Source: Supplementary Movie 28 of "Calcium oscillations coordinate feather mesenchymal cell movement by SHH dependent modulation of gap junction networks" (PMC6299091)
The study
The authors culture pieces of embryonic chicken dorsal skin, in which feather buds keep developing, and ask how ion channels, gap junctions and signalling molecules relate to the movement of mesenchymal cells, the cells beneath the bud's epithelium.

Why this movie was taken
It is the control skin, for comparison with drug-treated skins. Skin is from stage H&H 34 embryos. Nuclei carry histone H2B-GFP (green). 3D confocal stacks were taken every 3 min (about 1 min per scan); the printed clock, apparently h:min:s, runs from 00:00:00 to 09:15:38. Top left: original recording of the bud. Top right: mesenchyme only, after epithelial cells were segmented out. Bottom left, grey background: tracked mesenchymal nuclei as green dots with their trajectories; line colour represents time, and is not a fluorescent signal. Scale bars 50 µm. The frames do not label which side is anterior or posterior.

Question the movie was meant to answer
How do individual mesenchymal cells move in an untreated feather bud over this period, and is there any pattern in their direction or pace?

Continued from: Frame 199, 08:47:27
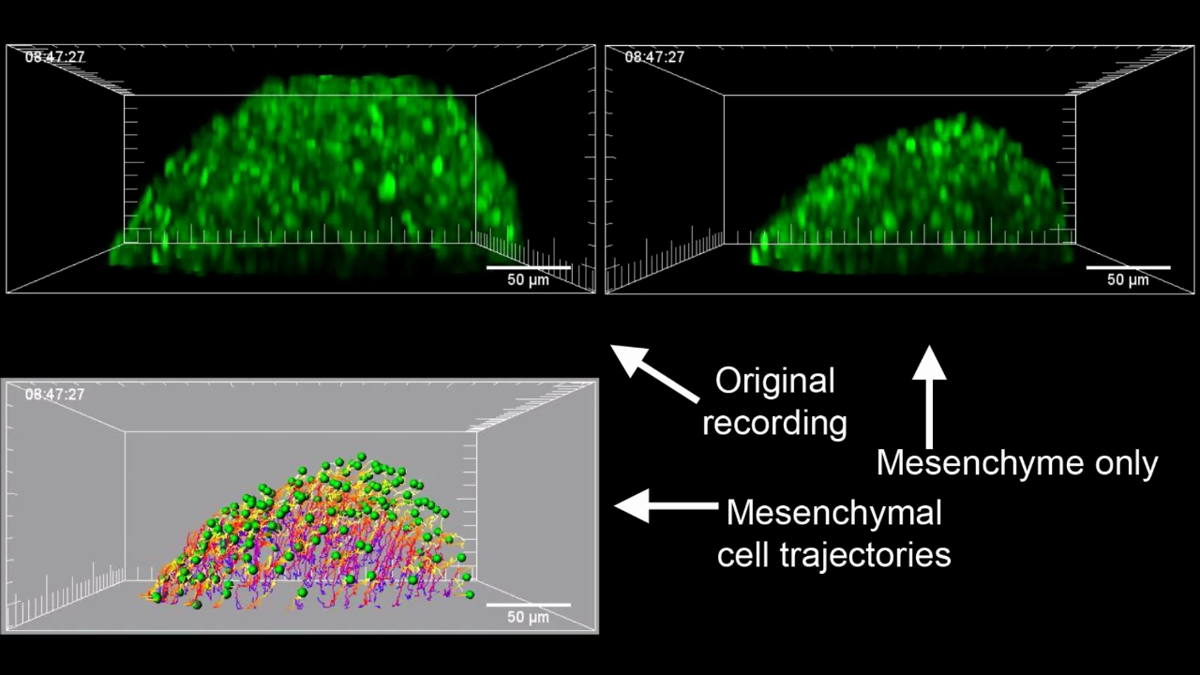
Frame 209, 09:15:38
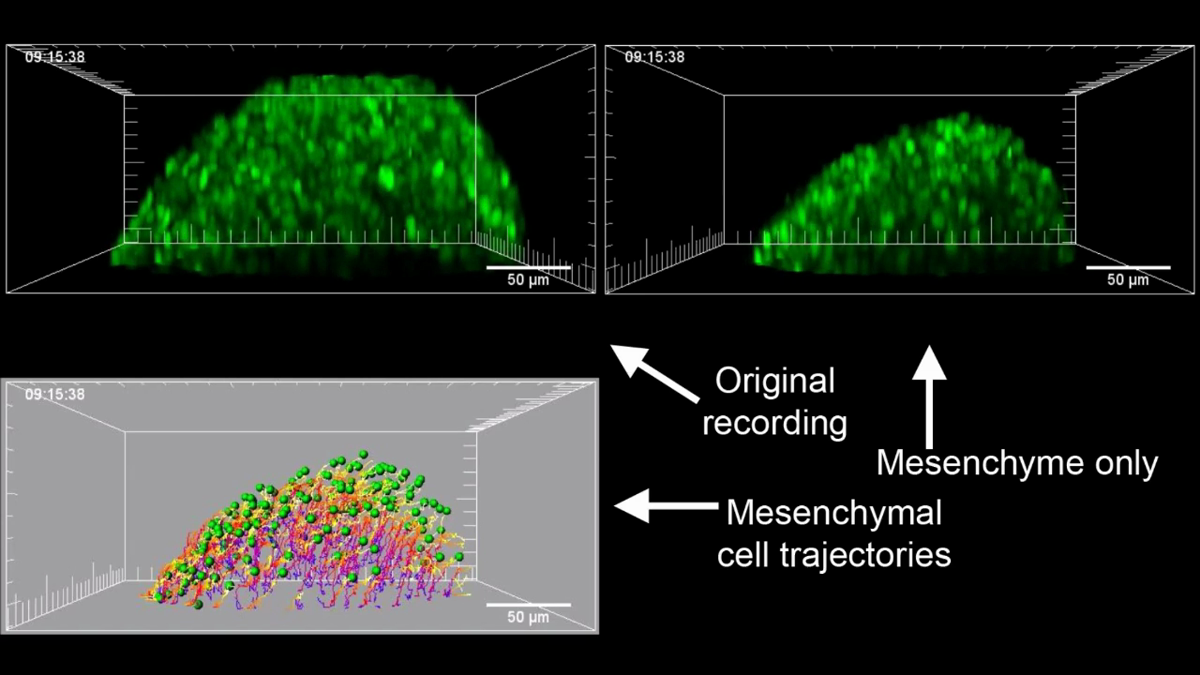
The mesenchymal core changes little in this last half hour: its summit and highest tracked cells rise by 1 µm or less, a near-pause in climbing like the one around 04:00–05:10, while tracked cells still edge about 1 µm toward the lean. The foot away from the lean shifts about 2 µm the same way, continuing the shared sideways movement. Several tracks end, including some at the base.

Near the leaning flank, one large bright nucleus climbs about 4 µm while its neighbours stay or drop slightly. It is probably epithelial, so it says little about mesenchymal pace.

Over nine hours the core gained roughly 30 µm in height, and individual cells that could be followed for most of it travelled some 15–35 µm, about 3 µm/h, along fairly straight paths. Early path segments lie mostly at the base and late ones near the core's surface, showing movement toward the tip and one side without large-scale reversal. Pace varied by position and also in time, with a fast early climb, a largely sideways middle period and a later renewed climb that the cells shared. This coherence suits guided collective migration combined with growth and some tissue drift. Whether ion channels or gap junctions supply that coordination needs the drug-treated skins.

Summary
A feather bud elongates when its mesenchymal core extends beneath an epithelial cap. In this untreated skin the core gained roughly 30 µm in height over 9 h 15 min, while its highest point moved about 45 µm toward one side, probably posterior because feather buds normally grow out in that direction (PMC8214094). Individual cells moved less, about 15–35 µm in projection, so much of the summit's shift is a change in the core's shape. The foot away from the lean shifted only about 5 µm, so drift cannot explain most of the tilt.

The core hardly rose for 40 minutes, then gained about two fifths of its total height by 01:44, with the epithelium rising too. Climbing slowed after about 02:25 and nearly stopped around 04:00–05:10, while sideways movement grew and peaked between about 05:10 and 06:20. By 07:34 most tracked cells had left the central base, and many lay along the upper slope and near the core's surface. Both movements then strengthened again until about 08:45. The whole bud's top had flattened against the imaging limit from about 04:00. Guided migration combined with tissue growth fits best, but H2B-GFP nuclei cannot reveal the cue, or separate active crawling from passive carriage.

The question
The movie answers this largely, in projection. Mesenchymal cells move persistently toward the tip and one side, along slightly wavering paths: the cells followed longest kept about four fifths of their path length as net displacement, at about 3 µm/h. Direction varies with position and time: cells near the leaning flank move more outward than upward, and the whole population shifts from climbing to sideways movement and back to both.

Pace is shared but not steady. Median climb was near zero at first, 6–7 µm/h around 00:50–01:35, below 1 µm/h around 04:00–05:10, and 2–3 µm/h again around 07:35–08:25. These are slow common changes, not a demonstrated rhythm, and two one-step lifts of about 1.4 µm are probably explant shifts. Foot cells lagged early. Dependence on channels or gap junctions needs the treated skins. Other work by this field reports that calcium-channel and gap-junction blockers leave cells moving upward without alignment to the anterior–posterior axis (PMC8214094). Two companion movies (29 and 30), whose treatments I could not confirm, show cores that rise with far less sideways shift of the summit, about 10 µm or less.

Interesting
First, nuclear signal drains from the core's base as tracked cells leave it: it falls to roughly a third centrally and a seventh on the leaning side, while the far foot stays bright. Depletion of basal cells without full replacement could explain this, but so could light loss through a thickening bud. I am confident of the dimming, not its cause; sectioning with nuclear counts, or EdU labelling and photoconversion of basal cells, would distinguish them.

Second, climbing and tilting peak at different times. They may be partly separate processes, or the core may meet resistance at its tip and bend. Confidence is moderate, since projection, segmentation and mounting could contribute; replicate buds, drift-corrected three-dimensional tracks and epithelial tension measured by laser ablation would test it.

Third, cells at the foot away from the lean lag. A few of the outermost creep outward by up to about 3 µm over the first four hours, while others just inside begin to climb, and by 06:22 all move toward the lean. They may receive a weaker or later cue, or be pulled by the core. Confidence is low to moderate because few cells could be followed and the margin moves with them; tracking relative to surrounding skin, with local photoablation or implanted signalling beads, could separate these.

